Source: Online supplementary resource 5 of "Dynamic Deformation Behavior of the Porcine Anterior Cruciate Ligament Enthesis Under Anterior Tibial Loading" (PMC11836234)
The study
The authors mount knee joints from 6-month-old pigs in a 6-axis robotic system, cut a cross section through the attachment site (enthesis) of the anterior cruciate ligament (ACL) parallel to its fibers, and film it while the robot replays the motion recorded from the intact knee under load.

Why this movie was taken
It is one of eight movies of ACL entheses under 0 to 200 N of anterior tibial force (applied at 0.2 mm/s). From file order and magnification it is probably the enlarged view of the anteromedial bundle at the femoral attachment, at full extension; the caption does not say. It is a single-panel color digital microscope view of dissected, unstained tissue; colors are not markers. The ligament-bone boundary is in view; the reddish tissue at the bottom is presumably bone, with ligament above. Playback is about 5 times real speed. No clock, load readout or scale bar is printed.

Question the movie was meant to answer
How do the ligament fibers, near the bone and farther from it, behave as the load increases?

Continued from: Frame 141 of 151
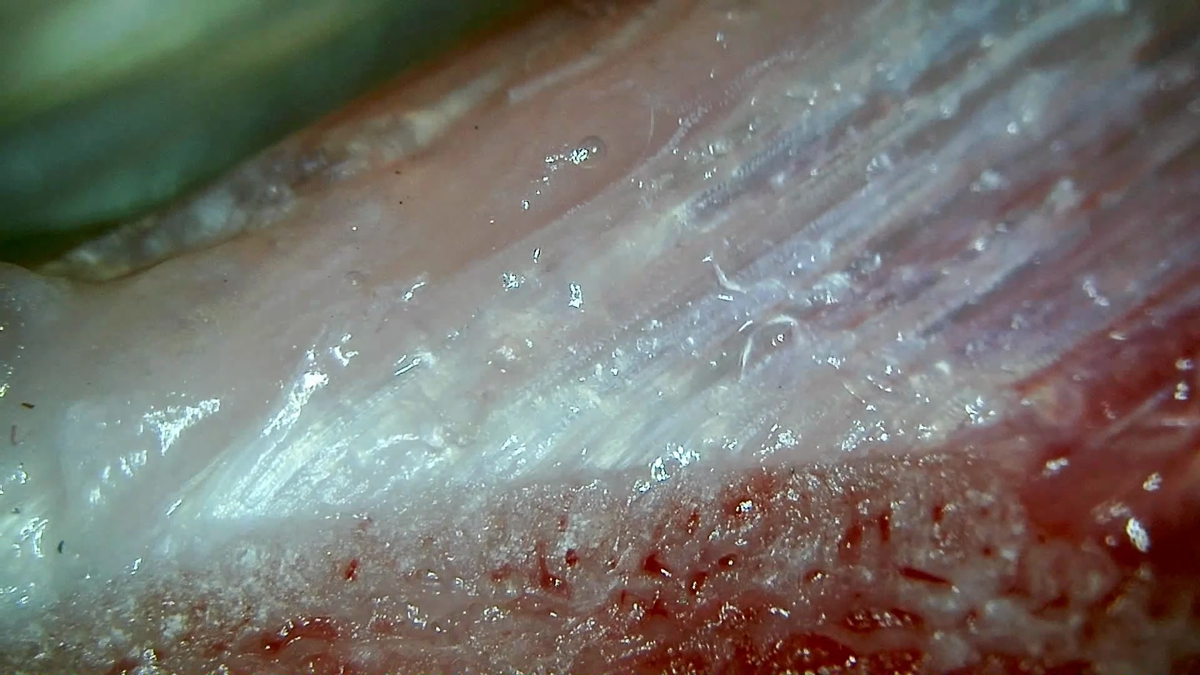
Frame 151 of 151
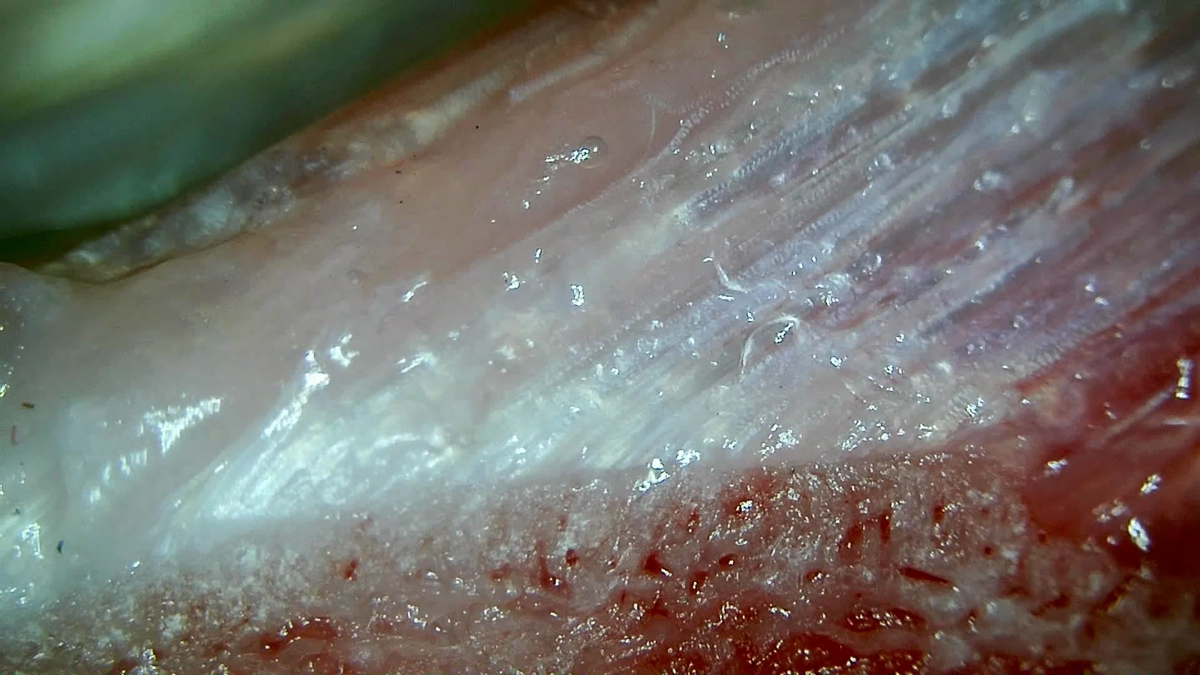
The whole specimen stops moving together at about frame 141, so the robot has probably reached the end of its replayed motion and is holding the joint. Bone, midsubstance and overlying tissue all drop within a few frames to a small fraction of their earlier speed. Only a slight creep of the ligament along the junction remains, which could be the tissue settling under held load. Nothing recoils.

The cross-banding sharpens in the outer and middle midsubstance and along the deep margin, most clearly from about frame 146. Glints there sharpen too, while the insertion fibers at the other end blur, so the focus is shifting toward the midsubstance. With the joint stationary, fresh slackening is unlikely. The refocused view shows how much crimp is left: outer midsubstance bands have about half the contrast they had at the start at comparable sharpness, so part of the straightening there is probably real. The deep marginal fascicle is still clearly banded, so it seems to have carried little stretch.

The insertion fibers stay anchored, without visible tearing. Overall, the far fascicles steepened early, the fibers at the bone leaned later, and the bend between them largely straightened in the outer and middle fascicles. The load reached is not shown.

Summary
The ligament passes joint load from wavy collagen fascicles, through fibers that bend into the enthesis, to bone. At frame 1 the fascicles are clearly crimped, and the outer one bends by about 26° as it nears the bone. From frames 1 to 66 the overlying tissue slides along the ligament, fast at first and then slowing. The midsubstance swings away from an almost fixed bone, so the outer and middle fascicles turn about 5° steeper. Crimp fades away from the bone from about frame 30, where loss of focus contributes. It fades in the curved fibers just above the bone between frames 47 and 66, where focus stays good.

From about frames 60 to 70 the bone also moves, less than the ligament. At about frame 67 the midsubstance reverses, sliding along the junction and settling back toward it. The fibers at the bone lean progressively toward the pull. Focus softens around frame 117, so the beading that returns afterward was probably only blurred. All motion nearly stops together at about frame 141, with no visible tearing or detachment.

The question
The movie answers this in part. Fibers farther from bone move most and rotate early: those of the outer and middle fascicles steepen by about 5° by frame 66, then change little. Fibers at the bone stay anchored and rotate later and more: they lean by 2 to 5° by frame 66 and 10 to 12° by frame 141, as they lose banding (frames 47 to 66). The bend of the outer fascicle thus falls from about 26° to 9°, and a middle one nearly straightens, while fibers at the deep end of the attachment keep most of theirs. Uncrimping is incomplete: outer midsubstance bands keep about half their initial contrast at frame 151, and the deep margin is still banded. Angles are projected onto the cut surface, and without a load readout no change can be assigned a load.

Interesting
The bend at the insertion straightens in two steps, far fibers first (frames 1 to 66) and bone-anchored fibers mainly later (frames 47 to 122). In human ACL entheses, more acute attachment angles have been linked to greater fiber strain [PMC4943914], so leaning over may concentrate strain at the bone. I am fairly confident of the rotation, not of its strain. Depth-resolved imaging with synchronized load would test this.

The middle and deep fascicles draw apart (frames 35 to 85) and later close up (frames 85 to 122). They may be recruited at different times, or the cut surface may tilt. Confidence is moderate. Stereo views of the surface could separate these.

Curled strands, not evident at frame 1, stand out on the middle fascicles by frames 47 to 85 and ride with the tissue to frame 151. They may be cut fibrils or interfascicular connective tissue freed by sliding, or simply lifted by fluid. I am confident they appear, not of their cause. Second-harmonic imaging and elastin staining afterward could identify them.

